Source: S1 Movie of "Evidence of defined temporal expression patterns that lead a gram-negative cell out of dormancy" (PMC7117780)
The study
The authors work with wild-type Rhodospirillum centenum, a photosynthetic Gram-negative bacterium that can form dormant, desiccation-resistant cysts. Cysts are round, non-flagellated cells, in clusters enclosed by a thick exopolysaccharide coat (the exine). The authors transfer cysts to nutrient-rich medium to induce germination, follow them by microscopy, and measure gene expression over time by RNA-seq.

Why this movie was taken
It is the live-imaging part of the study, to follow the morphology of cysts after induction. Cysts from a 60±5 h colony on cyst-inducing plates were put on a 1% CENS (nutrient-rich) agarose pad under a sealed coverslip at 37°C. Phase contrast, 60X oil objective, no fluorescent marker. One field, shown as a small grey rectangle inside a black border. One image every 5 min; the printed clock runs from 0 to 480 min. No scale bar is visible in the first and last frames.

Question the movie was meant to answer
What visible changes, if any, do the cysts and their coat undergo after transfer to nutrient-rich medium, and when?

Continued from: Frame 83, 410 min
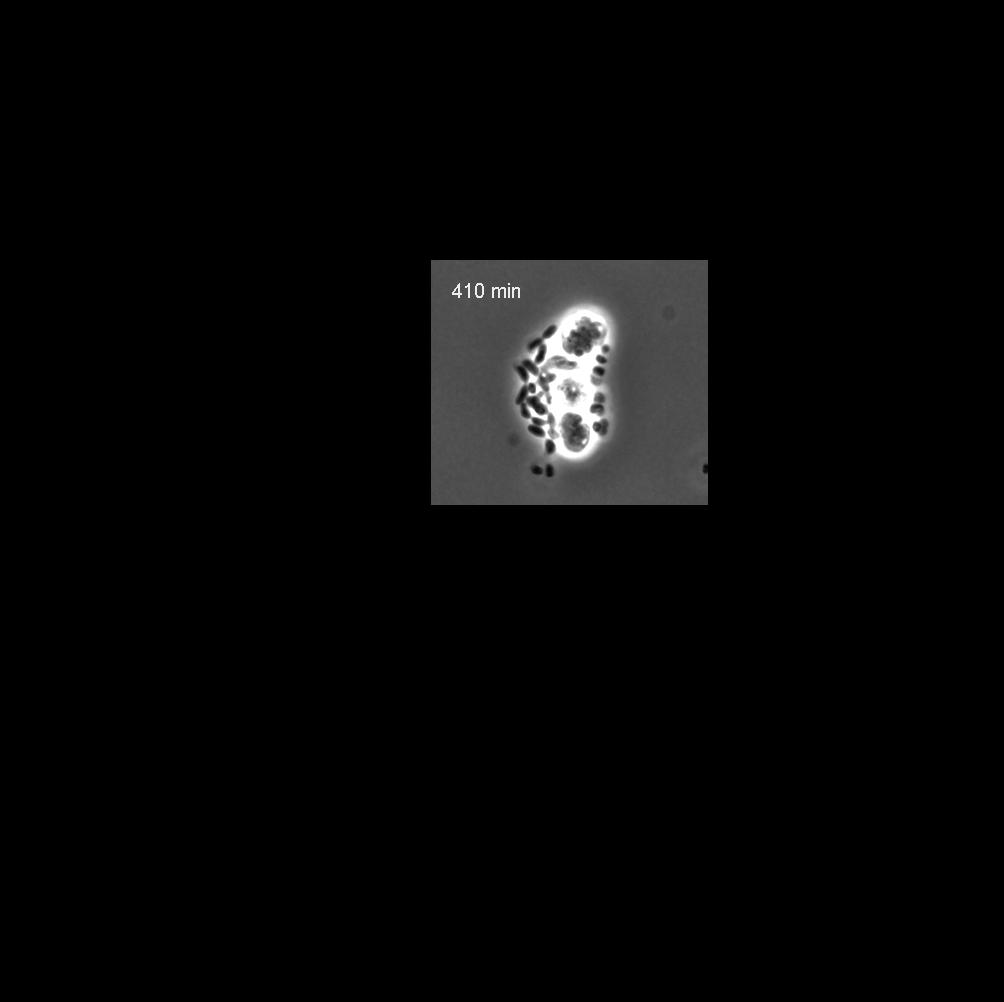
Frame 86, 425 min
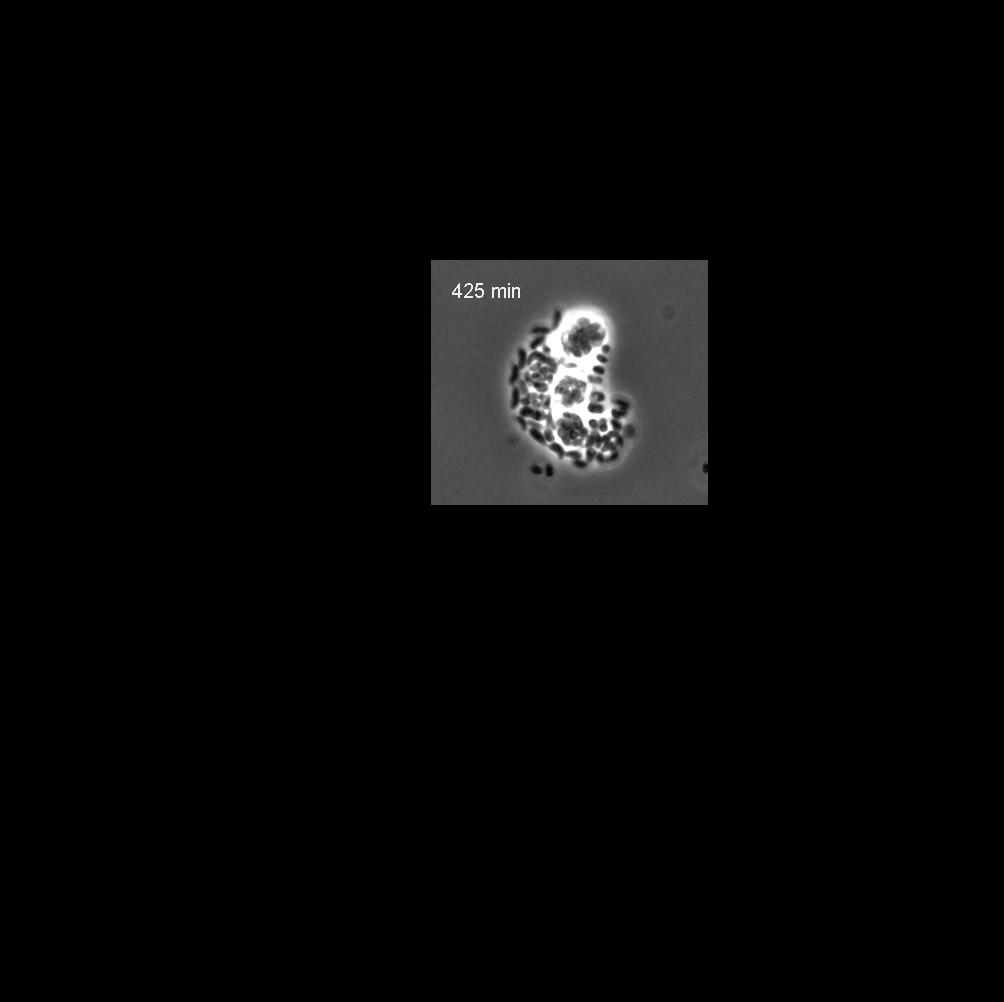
Cells now emerge on the lowest group's other side, probably because a second compartment opens, and the number outside the coat climbs steeply. Between 410 and 415 min about five dark, short rods appear between this group and the small cysts, and some fifteen lie there by 425 min. The group simultaneously loses its pale rim and bright spot and resolves into many small cells, which makes it the likely source. Yet its outline hardly shrinks, so either it is a deep stack that releases only some of its cells or part of the crowd comes from elsewhere, such as layers out of focus or germinating cysts beyond the field. Division cannot supply so many cells in ten minutes.

The pair's elongated remnant collapses to a sliver between 415 and 420 min as a tangle of rods appears beside it, suggesting that its remaining cells slipped out. The middle group resolves into a full packet by 425 min, doubling its visible outline in one step, so it had not emptied; cells that were out of focus probably settled into view as the opened cluster relaxed.

Released rods line up along smooth outer edges, perhaps held by residual exine or a fluid film, and none is seen to swim off. The uppermost group stays enclosed. The small cysts shift in focus as their neighbours move, without clear growth, and the outliers do not change.

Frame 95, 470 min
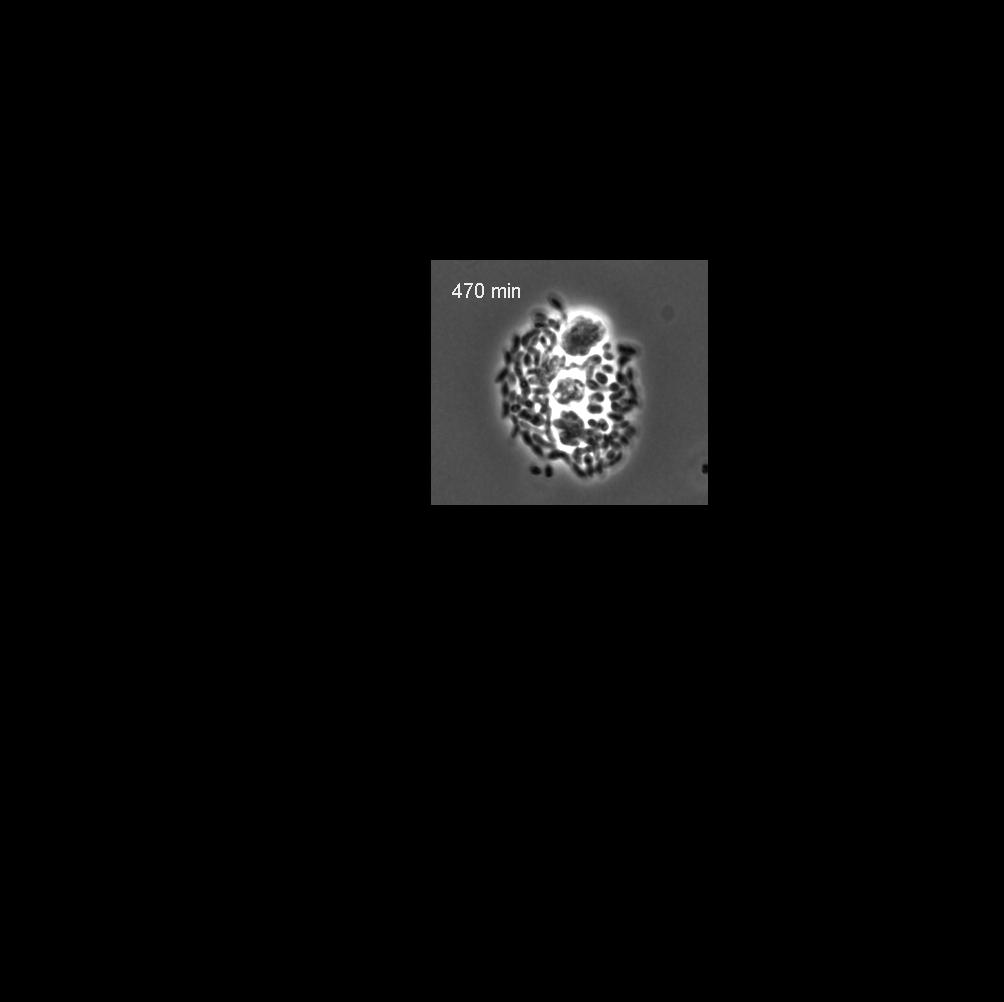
The released cells now spread around both sides of the coat, and more keep appearing. Between 430 and 435 min about six short, dark rods appear on the flank outside the small cysts. They are not simply rods that slid along, because the crowd beside the lowest group does not thin out at the same time. In the same five minutes a pale, flattened body in the middle of the small-cyst row is replaced by darker cells, so this previously quiet flank may have opened there; arrival from outside the field is also possible. The leading rods then creep past the small cysts by about two rod lengths by 470 min, slow enough for pushing or sliding in a crowd.

On the opposite side, the tangle next to the pair's emptied site loosens from about 450 min into longer, some curved, cells, as expected if vegetative shape is returning, though end-to-end cells could mimic this. The sliver I took for the pair's remnant becomes part of a thin string across the coat by 470 min, perhaps cells threading a weakened seam.

The uppermost packet stays enclosed and grows larger and denser. From about 445 min a long, curved cell lies between the middle packet and the small cysts, either an intruder or late outgrowth. Most small cysts and the outliers stay unchanged.

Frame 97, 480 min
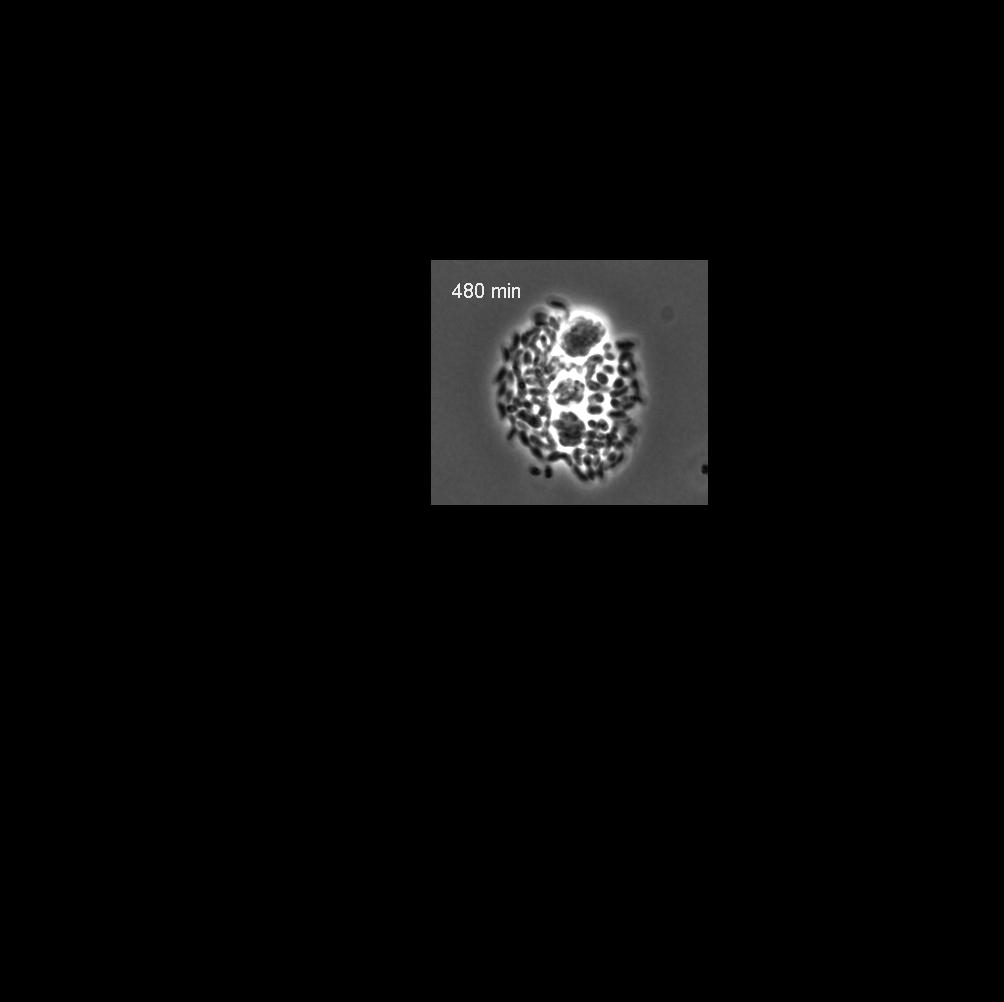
Germination is still incomplete at eight hours, and the last ten minutes bring local rearrangement rather than another large burst. The lowest packet rounds up, and a bright rim now separates most of it from the released cells it had merged with, several of which lie side by side as short rods. The cells at its breach have probably slid clear, leaving the remaining packet in its coat. On the opposite flank, the pale mottled mass beside the pair's emptied site breaks up, as if its last cells are spreading into the gap.

The string across the coat becomes more wavy but stays thinner than the rods, so it may be a coat seam or fluid channel rather than the threading cells I suggested at 470 min. Outer rods turn and edge outward, which growth pressure or weak motility could explain; none swims free. The uppermost packet stays enclosed, and most small cysts and the outliers remain unchanged. Coat opening thus remains local and unsynchronized, with exine persisting around the unopened groups.

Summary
*Rhodospirillum centenum* leaves dormancy here by growing inside its coat first and escaping later. The rounded cysts sit in compartments of a bright surround, interpreted as exine plus phase halo. Some larger cysts begin to pale within the first hour, while the outline hardly changes. The cluster then lengthens steadily, by about 3–4% at 120 min, 7% at 180 min, 10–12% at 240 min and close to 20% at 350 min, and the coat margin moves out beside the growing groups only. The swelling bodies probably become packets of dividing cells. A single rod lies outside at 355 min, and eight to ten appear by 360 min as the pair's compartment collapses. More rods appear between 385 and 390 min, beside the lowest group from 410–415 min, and outside the small cysts between 430 and 435 min. By 480 min many rods, some perhaps curved, flank the cluster. The uppermost and middle packets remain enclosed, while the lowest has probably released only part of its cells. Growth pressure probably splits the exine locally, possibly helped by enzymes. Most small cysts and the two outliers never visibly grow.

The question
The movie answers this partly. Visible change begins as paling within the first hour; swelling is slight at 120 min and clear by 180 min. The coat bulges, then first opens visibly between the 355 and 360 min frames, leaving short vegetative-looking rods outside. A second opening, at the lowest group, probably follows at 410–415 min. The 425 and 480 min frames show that the bright surround persists around unopened packets, so the coat opens locally rather than dissolving as a whole. Phase halo hides the exine's true edge, so thinning, chemical breakdown and the tear itself are unresolved. Divisions inside the coat are inferred, flagella are invisible, and one cluster cannot establish typical timing. The medium need not be the trigger: in other work these cysts needed light as well as, or instead of, nutrients [PMC8092318], and this movie has no dark control.

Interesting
1. Cells seem to multiply before release, so coat escape may not be needed to resume division. I am fairly confident: packets resolve into many small units by 425 min, and the uppermost packet's outline grows by about a third between 380 and 480 min while still enclosed, although stacking prevents counting. Confocal time-lapse with a membrane dye or fluorescent division protein would test this, as would blocking division.

2. Neighbours sharing one coat germinate unequally. Larger groups grow, while most small dark cysts stay unchanged for eight hours. The difference is clear, but its cause is not: storage reserves, maturity, viability or dormancy depth could explain it. Scoring many clusters for initial size, granule content (Nile red) and viability, then outgrowth over longer imaging, would separate these.

3. More rods gather around the cluster than its visible packets seem to lose, and they stay packed along it. The first rod appears before any compartment visibly opens, and the lowest packet hardly shrinks as some fifteen rods appear beside it. Hidden layers could hold the missing cells, or motile cells from other cysts could collect here in a film of liquid or residual exine; I cannot choose. Labelling clusters in different colours, imaging a wider field in depth at short intervals, and labelling exopolysaccharide and flagella would help.

